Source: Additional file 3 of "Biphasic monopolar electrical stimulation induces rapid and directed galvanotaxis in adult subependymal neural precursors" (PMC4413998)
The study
The authors grow neural precursor cells (NPCs) from the subependymal zone of adult male CD1 mouse brains as neurospheres, plate them in chambers, and film and track the cells with or without charge-balanced biphasic electrical stimulation.

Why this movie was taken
It shows the biphasic bipolar (BPBP) condition, in which each pulse has two phases equal in amplitude and duration but opposite in polarity. Neurospheres sat 17 to 20 hours on Matrigel with growth factors (EGF, bFGF, heparin) to keep cells undifferentiated; they were then imaged during stimulation. Printed label: 3 mA, 500 µs, 400 Hz. Single greyscale panel; no fluorescent marker is mentioned. Overlaid + (left) and − (right) signs appear to mark the anode and cathode sides; the green dotted vertical lines are added overlays, not explained. Images were taken once per minute; 1 s of video = 15 min real time. Experiments lasted 2.5 to 6 h; this movie's exact length is not stated. No clock or scale bar is visible in the two frames supplied.

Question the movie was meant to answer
How, if at all, do the cells move during BPBP stimulation, and is there any relation to the + and − sides?

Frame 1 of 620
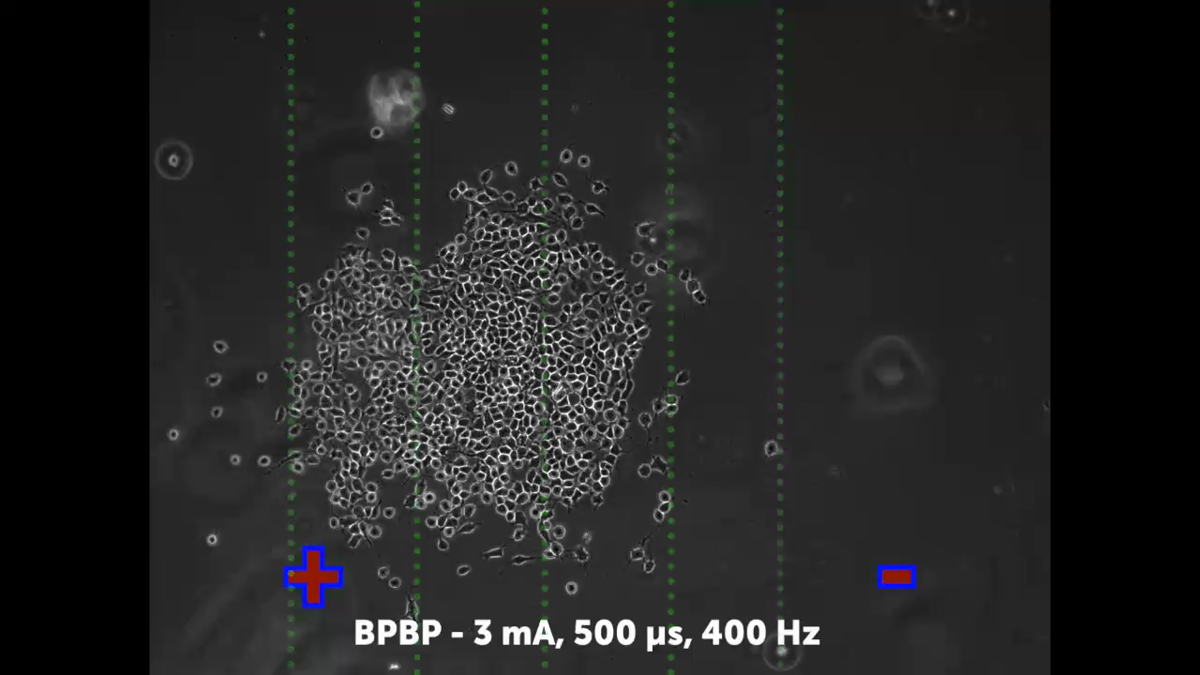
Neural precursor cells from the adult mouse subependymal zone have come out of a neurosphere and spread over Matrigel, whose laminin they probably grip through integrins. EGF and bFGF keep them undifferentiated and also favour division and motility. Such cells crawl by extending an actin-rich process, adhering and pulling the cell body after it; without a guiding cue, their directions should roughly cancel out. In other work, direct-current fields steer nearly all of these precursors toward the cathode, partly through EGF receptor signalling [PMC3166127]. Here each pulse phase is followed by one of equal size and opposite sign, so neither net charge nor pulse shape favours one electrode. The symmetry may matter more than the charge balance: a balanced pulse with a taller cathodal phase has been reported to guide them [PMC6978916]. The test is whether the cells can still acquire a direction.

At the outset the sphere has already flattened into a broad, largely single-layered colony. Its interior cells are packed into polygons against their neighbours, with phase-bright borders, while the margin is looser. Cells there are rounded or spindle-shaped, some with thin processes, which suggests that dispersal has begun. Loose cells already lie on all sides: rounded outliers well beyond the anode-side edge, and a comparable number in short strings close to the cathode-side edge, where only one cell has got far out. The processes show no obvious shared orientation, and one frame cannot reveal movement, so this uneven outline is the baseline for judging any later shift.

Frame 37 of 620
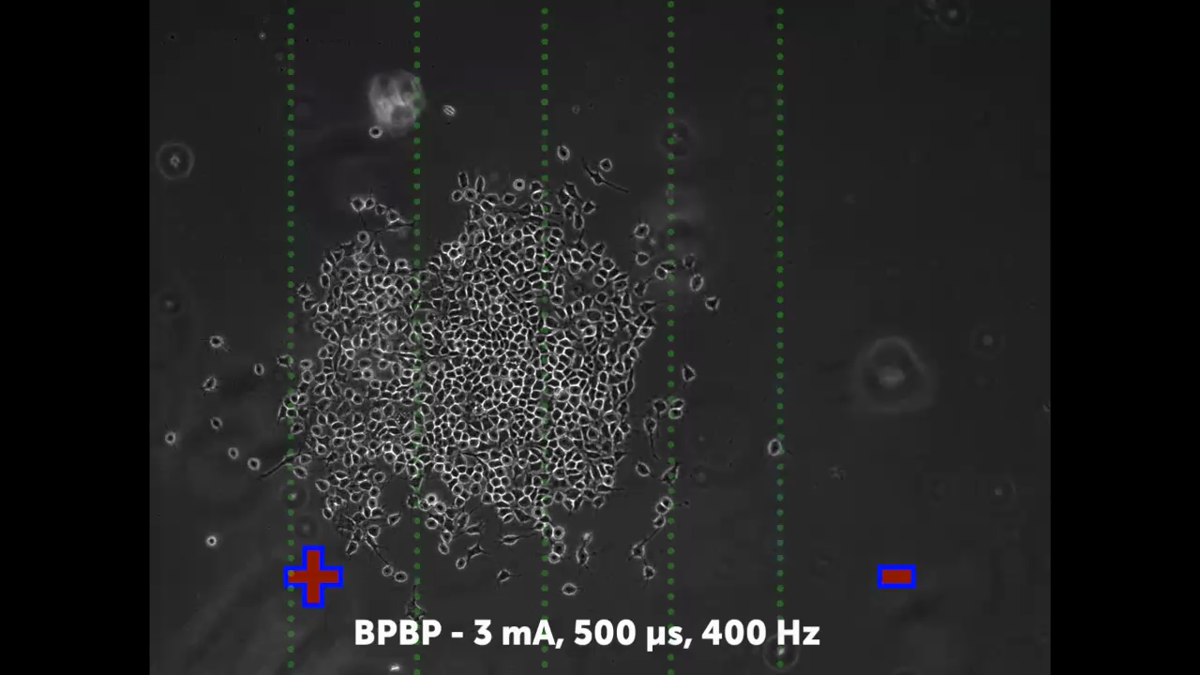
The precursors are crawling, but so far as individual explorers and not as a colony steered one way. If the video plays at a normal rate, this spans roughly 20 minutes, during which most loose cells move a cell diameter or less. Isolated cells beyond the anode-side edge mostly edge further out, while a pair off the cathode-side margin separates, one member advancing toward the cathode. These opposite movements fit dispersal into free space, probably helped by contact between neighbours, better than a shared electrical cue.

Shape changes outpace displacement. A cell above the colony stretches into a long spindle with a thin process, another on the anode side extends one outward, and a long process below the colony disappears. This is probably actin-driven probing, with protrusions tested and withdrawn. Packed interior cells shift only slightly and the main outline barely moves, as expected where neighbours restrict crawling. A slow directional response cannot yet be excluded.

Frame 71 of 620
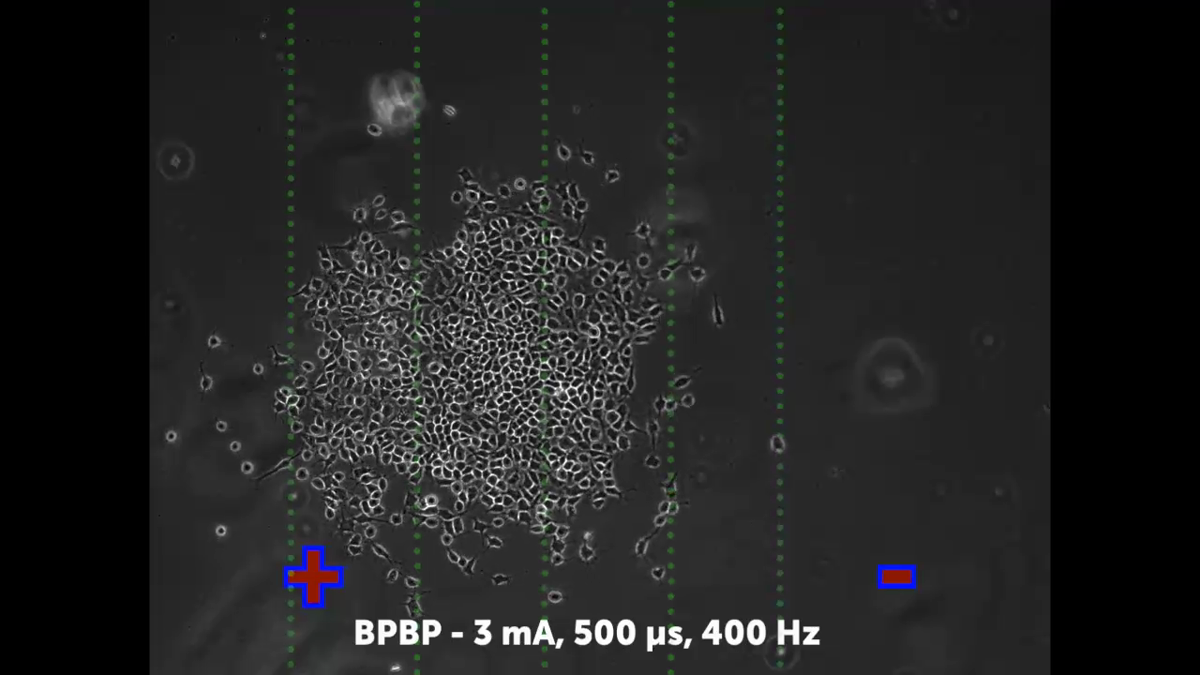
The precursors are still running separate crawl cycles, with no shared direction toward either electrode. Above the colony, the spindle gives up its longer process, the one pointing back toward the cathode side of the sheet, and moves about one and a half cell diameters along the shorter, opposite one, away from the sheet and slightly anode-ward, before becoming compact. Length of a process therefore does not decide the heading: one end probably won the competition for adhesion, and myosin contraction pulled the other in. The rounded cell beside it drifts the other way, into the space where the long process had lain. Beyond the cathode-side margin, one loose cell narrows into a long spindle lying across the electrode axis rather than along it, and another stretches obliquely.

Most other displacements over these roughly 17–20 minutes remain around a cell diameter or less. Below the colony, one cell moves toward the anode and another toward the cathode. Among the anode-side outliers, some barely move and a few come back toward the colony, so the outward drift noted earlier does not persist and looks more like random wandering. The packed interior reshuffles slightly without net movement. This fits a pulse train that leaves the cells motile but unsteered, although slow bias would need longer tracks.

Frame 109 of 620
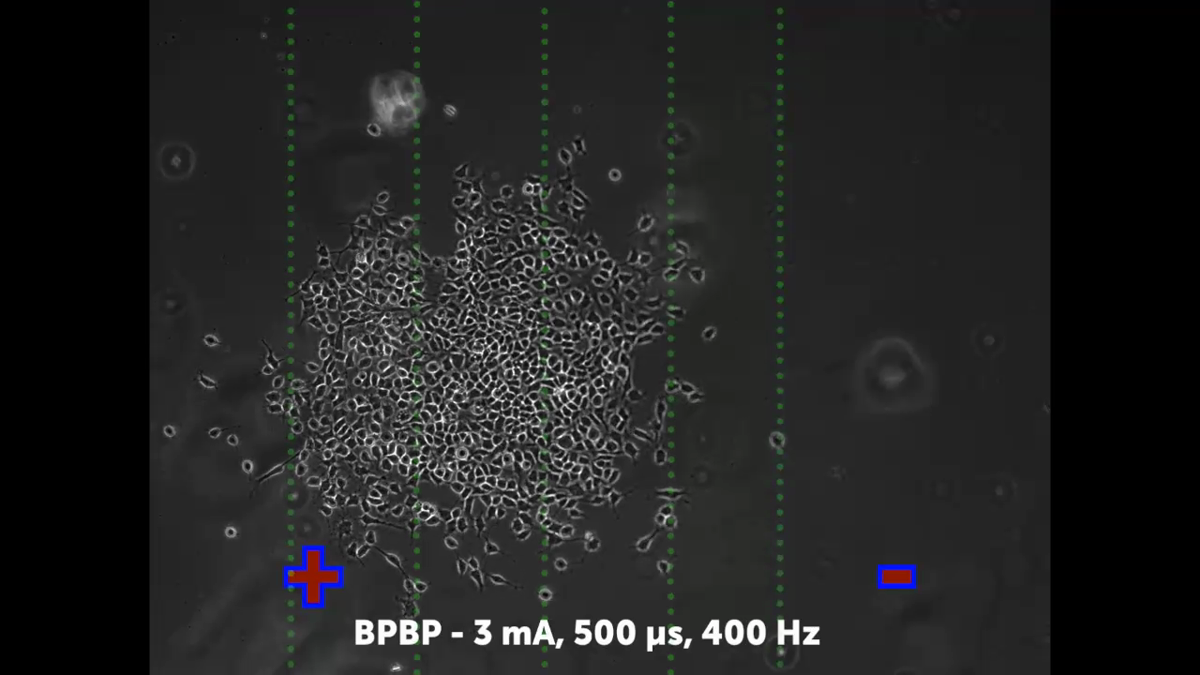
The precursors keep exchanging positions and shapes without gaining a common heading, and the first probable division appears. At the lower margin of the sheet, a bright, smoothly round cell elongates, becomes lumpy for a few minutes and gives way to smaller bodies side by side. This is the sequence expected of mitotic rounding, cleavage and cortical blebbing, and the growth factors favour it, although the DNA is unlabelled.

Beyond the cathode-side margin, the long spindle retracts into a rounded cell about one body length away. It travelled mainly along its own long axis, across the line between the electrodes and slightly back toward the anode, so its intrinsic front–rear polarity appears to set its course. Further out, the most cathode-ward loose cell stays rounded and nearly still. Among the anode-side outliers, one moves toward the colony while others barely shift; a cell below the colony edges toward the anode.

On the sheet's upper anode-side flank, the notch between two lobes deepens as cells separate, exposing bare substrate. Local traction exceeding weak cell–cell adhesion is a probable cause, and a field effect is not needed to explain it. Elsewhere, neighbours regroup, including small clusters off the cathode-side edge. Motility clearly persists during BPBP stimulation, but these movements still look locally driven.

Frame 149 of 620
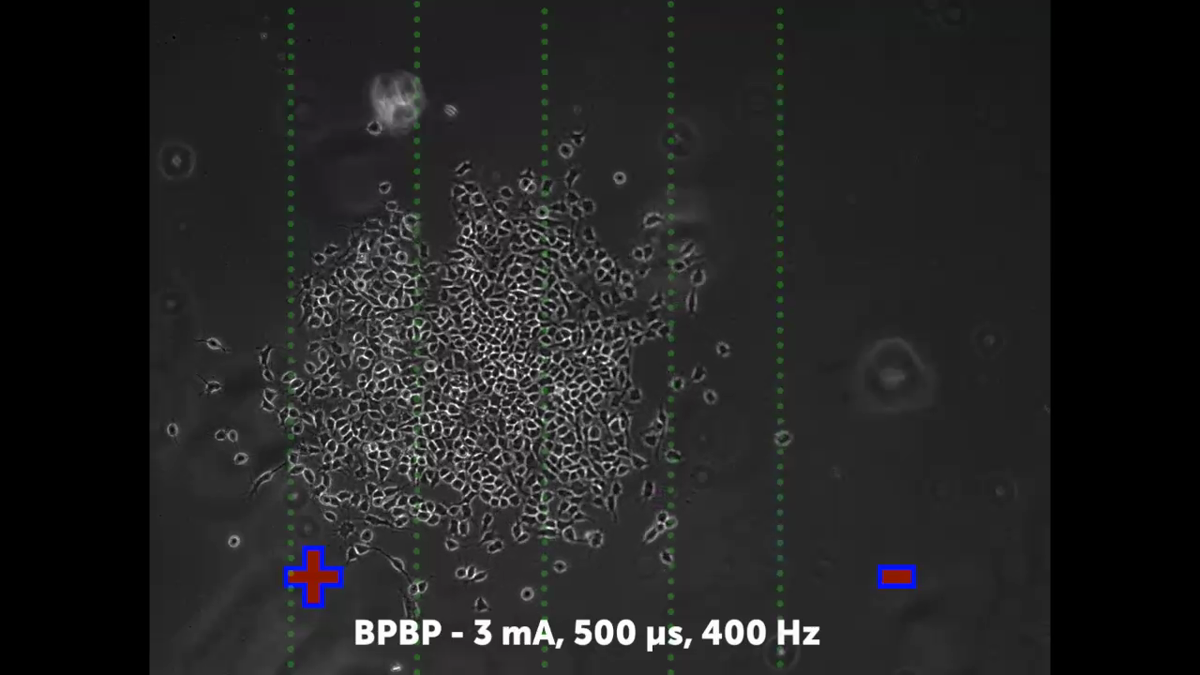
The precursors keep dispersing as individuals, and contacts off the cathode-side edge are now coming apart. A small cluster there splits into three separate cells, two ending further out by about a body length or less, while a neighbouring loner also moves cathode-ward and along the margin. Release from weak adhesion, followed by crawling onto bare Matrigel, probably explains this.

A few moves do favour the cathode: the outermost cathode-side cell, nearly still before, shifts by roughly half a diameter, and several anode-side outliers edge inward. However, one anode-side cell moves the other way, and a rounded cell below the colony travels about a diameter toward the anode. The movements are small and mixed, so they do not establish steering.

In the lower interior, a conspicuously round cell blends back into the sheet. It may have been mitotic or briefly less adherent; no daughter pair is resolved. The packed sheet otherwise only exchanges neighbours.

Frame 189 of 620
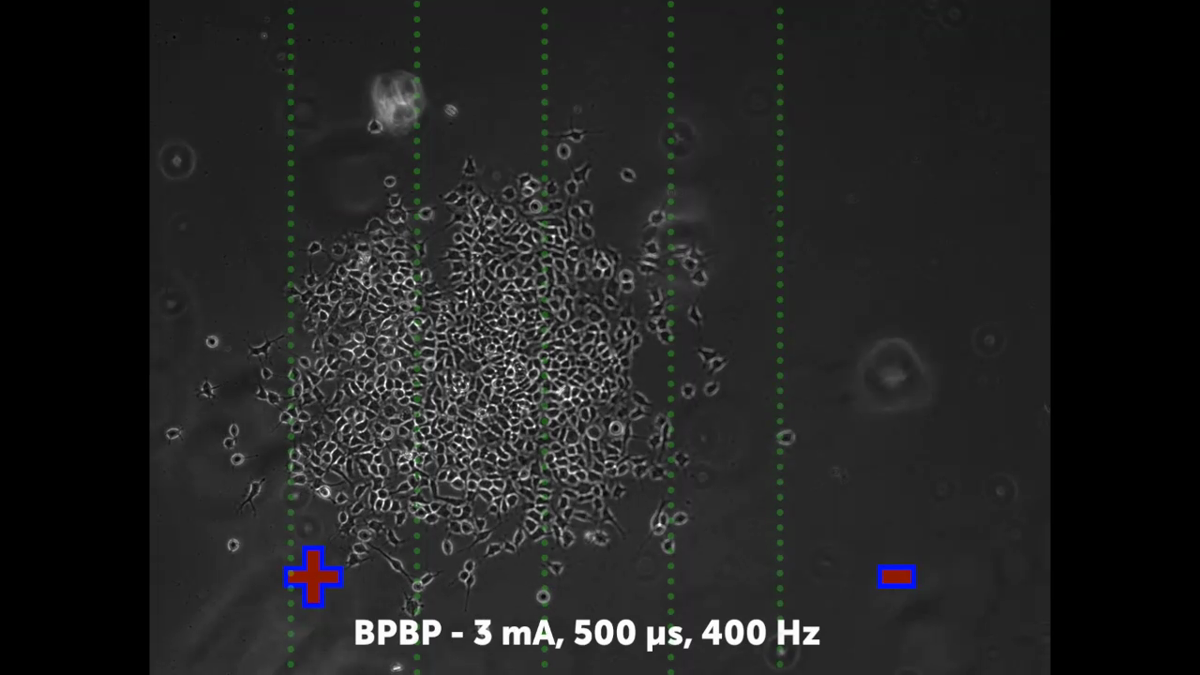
The precursors keep making and breaking contacts, and motility still shows no common direction. Beyond the cathode-side margin, two separated cells converge and spread against each other, while a neighbour just inside them moves slightly cathode-ward. Contact there is therefore reversible, probably through weak adhesion when their processes meet.

Below the colony, a rounded cell moves about a diameter toward the cathode. If it is the one that earlier went toward the anode, it has reversed, as expected of random walking. On the anode side, a spindle rounds up almost in place and another cell edges outward on branching processes. A cell above the colony extends processes toward both electrodes but barely moves, so aligning with the axis does not commit it to a direction.

Within the sheet, a few cells round up conspicuously, including one near the cathode-side edge that stays round. Growth factors make mitosis plausible, but temporary or lasting detachment is also possible, and no division is resolved.

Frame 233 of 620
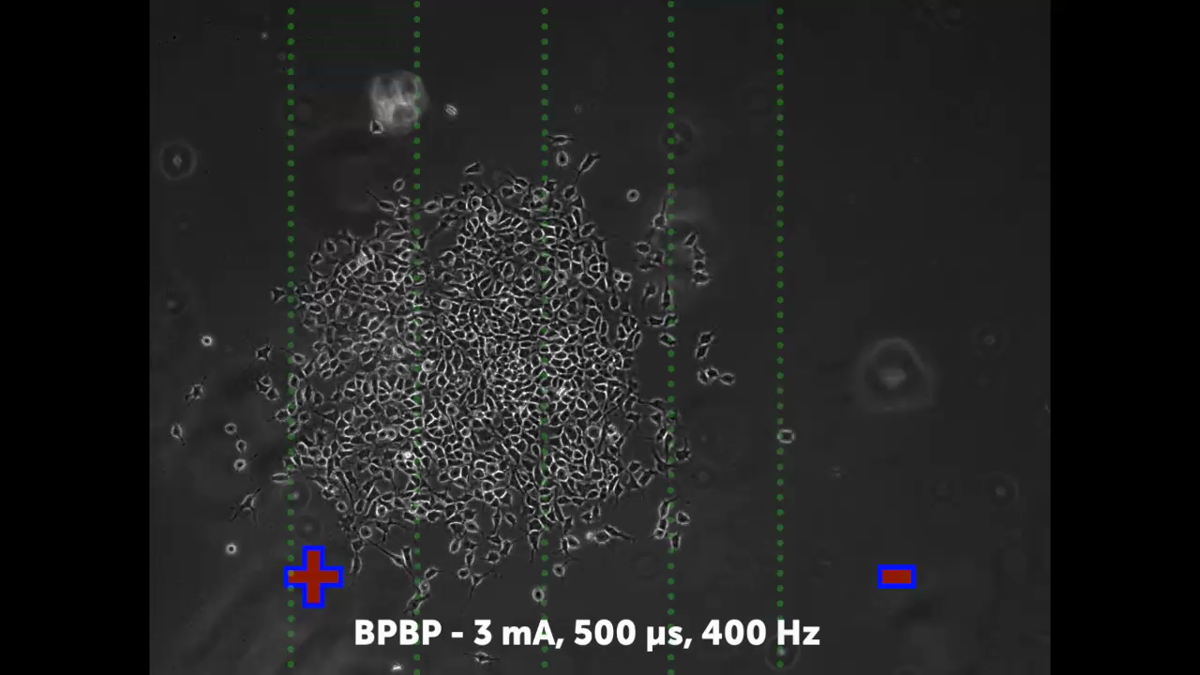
The precursors are dividing as well as crawling, as far as shape can show. The conspicuously round cell near the cathode-side edge elongates and within a few minutes becomes two bodies side by side, which then become harder to distinguish from the sheet. Another round cell, at the upper cathode-side margin, also splits into two against an unchanged neighbour, and a bright round cell at the lower anode-side edge loses its smooth outline and ends as smaller bodies. Such sequences favour mitosis over detachment: cells commonly round up to divide, then spread again after cytokinesis, and EGF and bFGF support this cycle. The DNA is unlabelled, so division remains an inference. It occurs toward both electrodes.

The notch on the upper anode-side flank, which had opened earlier, now largely fills as cells spread or move into it, so the gap was reversible local rearrangement and not the sheet breaking up.

Above the colony, the cell with processes toward both electrodes withdraws them and shifts about a body length anode-ward. One anode-side outlier also edges further out while others barely move. Beyond the opposite margin, loose cells regroup and one ends slightly cathode-ward, but the outermost cell stays put. Motility and probable proliferation therefore continue without evident steering.

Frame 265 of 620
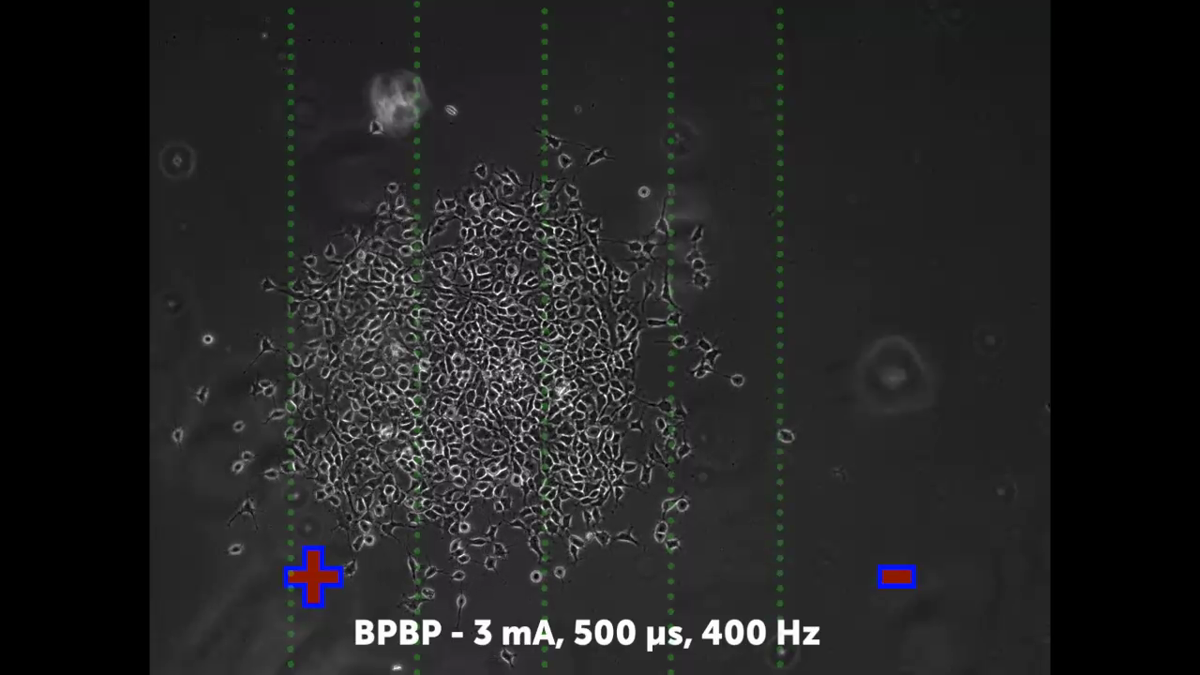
The precursors continue as independent random walkers, and moves toward the two electrodes still roughly cancel. Well below the colony, a loose cell crawls steadily more than a body length toward the cathode, and a rounded cell above the colony drifts about one diameter the same way. Against that, a cell leaves the anode-side margin for open Matrigel, trailing a process back to the sheet, and another above the colony extends a long process anode-ward. A rounded cell below the sheet moves steadily back toward it, across the electrode axis. Such persistence without a common heading suggests each cell keeps its own front–rear polarity.

Just off the cathode-side edge, a cell edges outward while tethered to its cluster by a thin process, but the outermost one stays put, as do most anode-side outliers.

In the packed centre, some cells look more elongated and several are newly round. Crowding and mitosis are plausible causes, but no division is resolved.

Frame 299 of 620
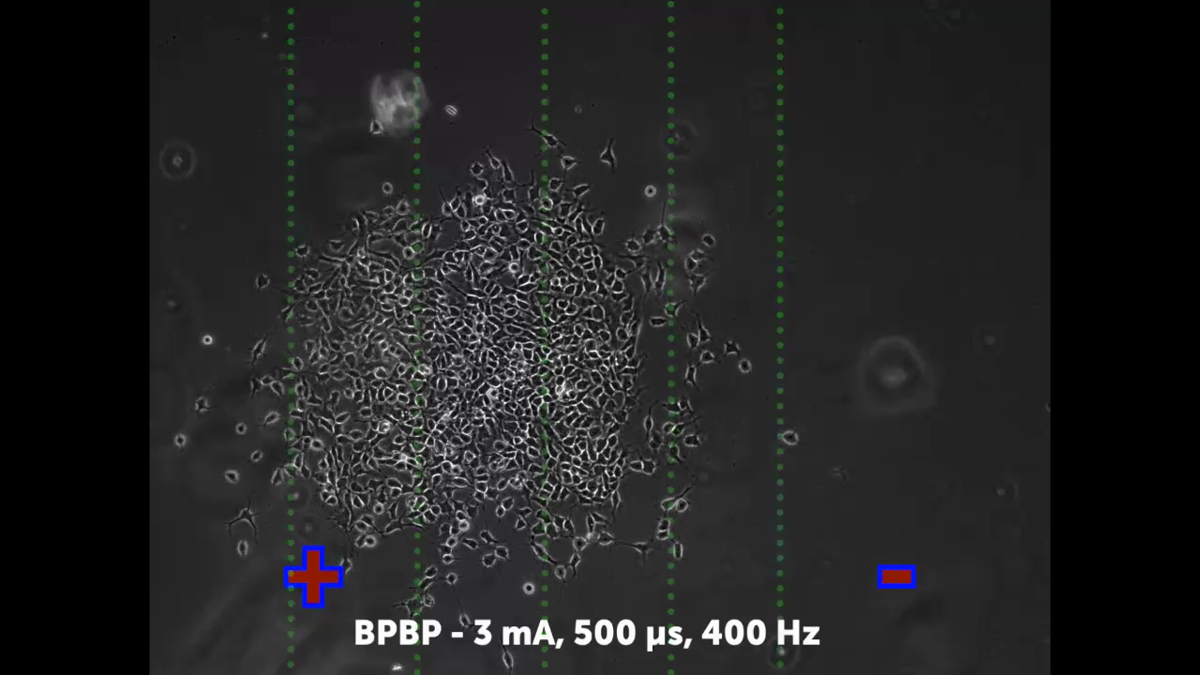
The precursors still disperse by local contacts and individual polarity, with no common heading. Off the cathode-side edge, a compact cluster loosens into separate cells. One advances about a body length cathode-ward and another spreads across the electrode axis. The rounded cell just beyond them moves mainly along the margin, while the outermost cell barely shifts. Weak adhesion giving way to traction, perhaps with contact repulsion, would explain this without a field cue.

On the anode side, the cell that trailed a process back to the sheet has now rounded up, the process gone, slightly further out. It probably detached its rear and contracted. Two neighbouring outliers separate in opposite directions, and most others stay near where they were. Below the colony, a rounded cell moves steadily away from the sheet and a little anode-ward.

Near the top of the sheet, an already rounded cell becomes strikingly phase-bright. Mitotic rounding is plausible, but loosened adhesion would look similar and no daughters are visible.

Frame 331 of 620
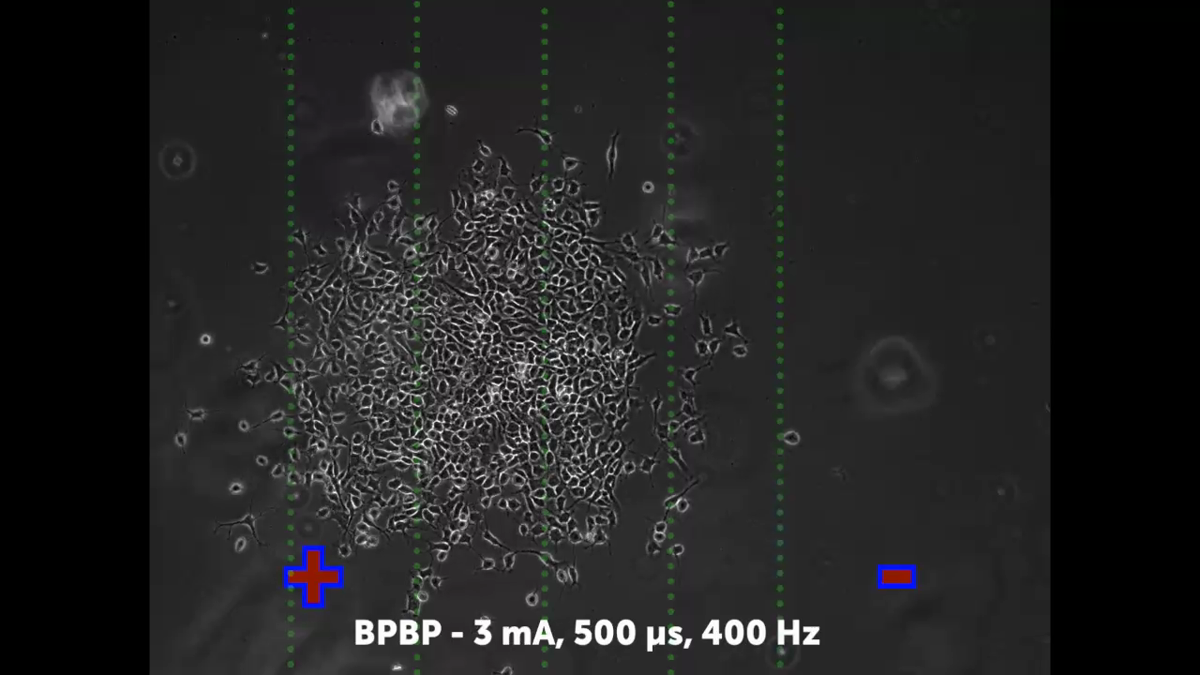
The precursors are dividing repeatedly while they wander. The strikingly phase-bright round cell near the top of the sheet turns lumpy and, within about ten minutes, is replaced by two bright bodies side by side, which stay together and then dim. A second bright round cell in the upper sheet elongates and separates into a pair, and a third, at the lower margin, does the same. Mitosis explains three such sequences better than loosened adhesion does: the daughters would be re-spreading after cytokinesis, though the DNA remains unseen.

Cell shape again answers to no single axis. Above the colony, a compact cell stretches into a long spindle across the electrode axis with little net travel, while its neighbour elongates anode-ward. On the anode side, a branched outlier lengthens its processes outward, but its body hardly moves. Off the cathode-side edge, some cells in the upper group extend cathode-ward, whereas a rounded cell lower down moves along the margin and slightly back toward the anode. The outermost cell remains nearly still. Local, probably actin-driven polarity continues to explain these mixed movements better than steering by the balanced pulses.

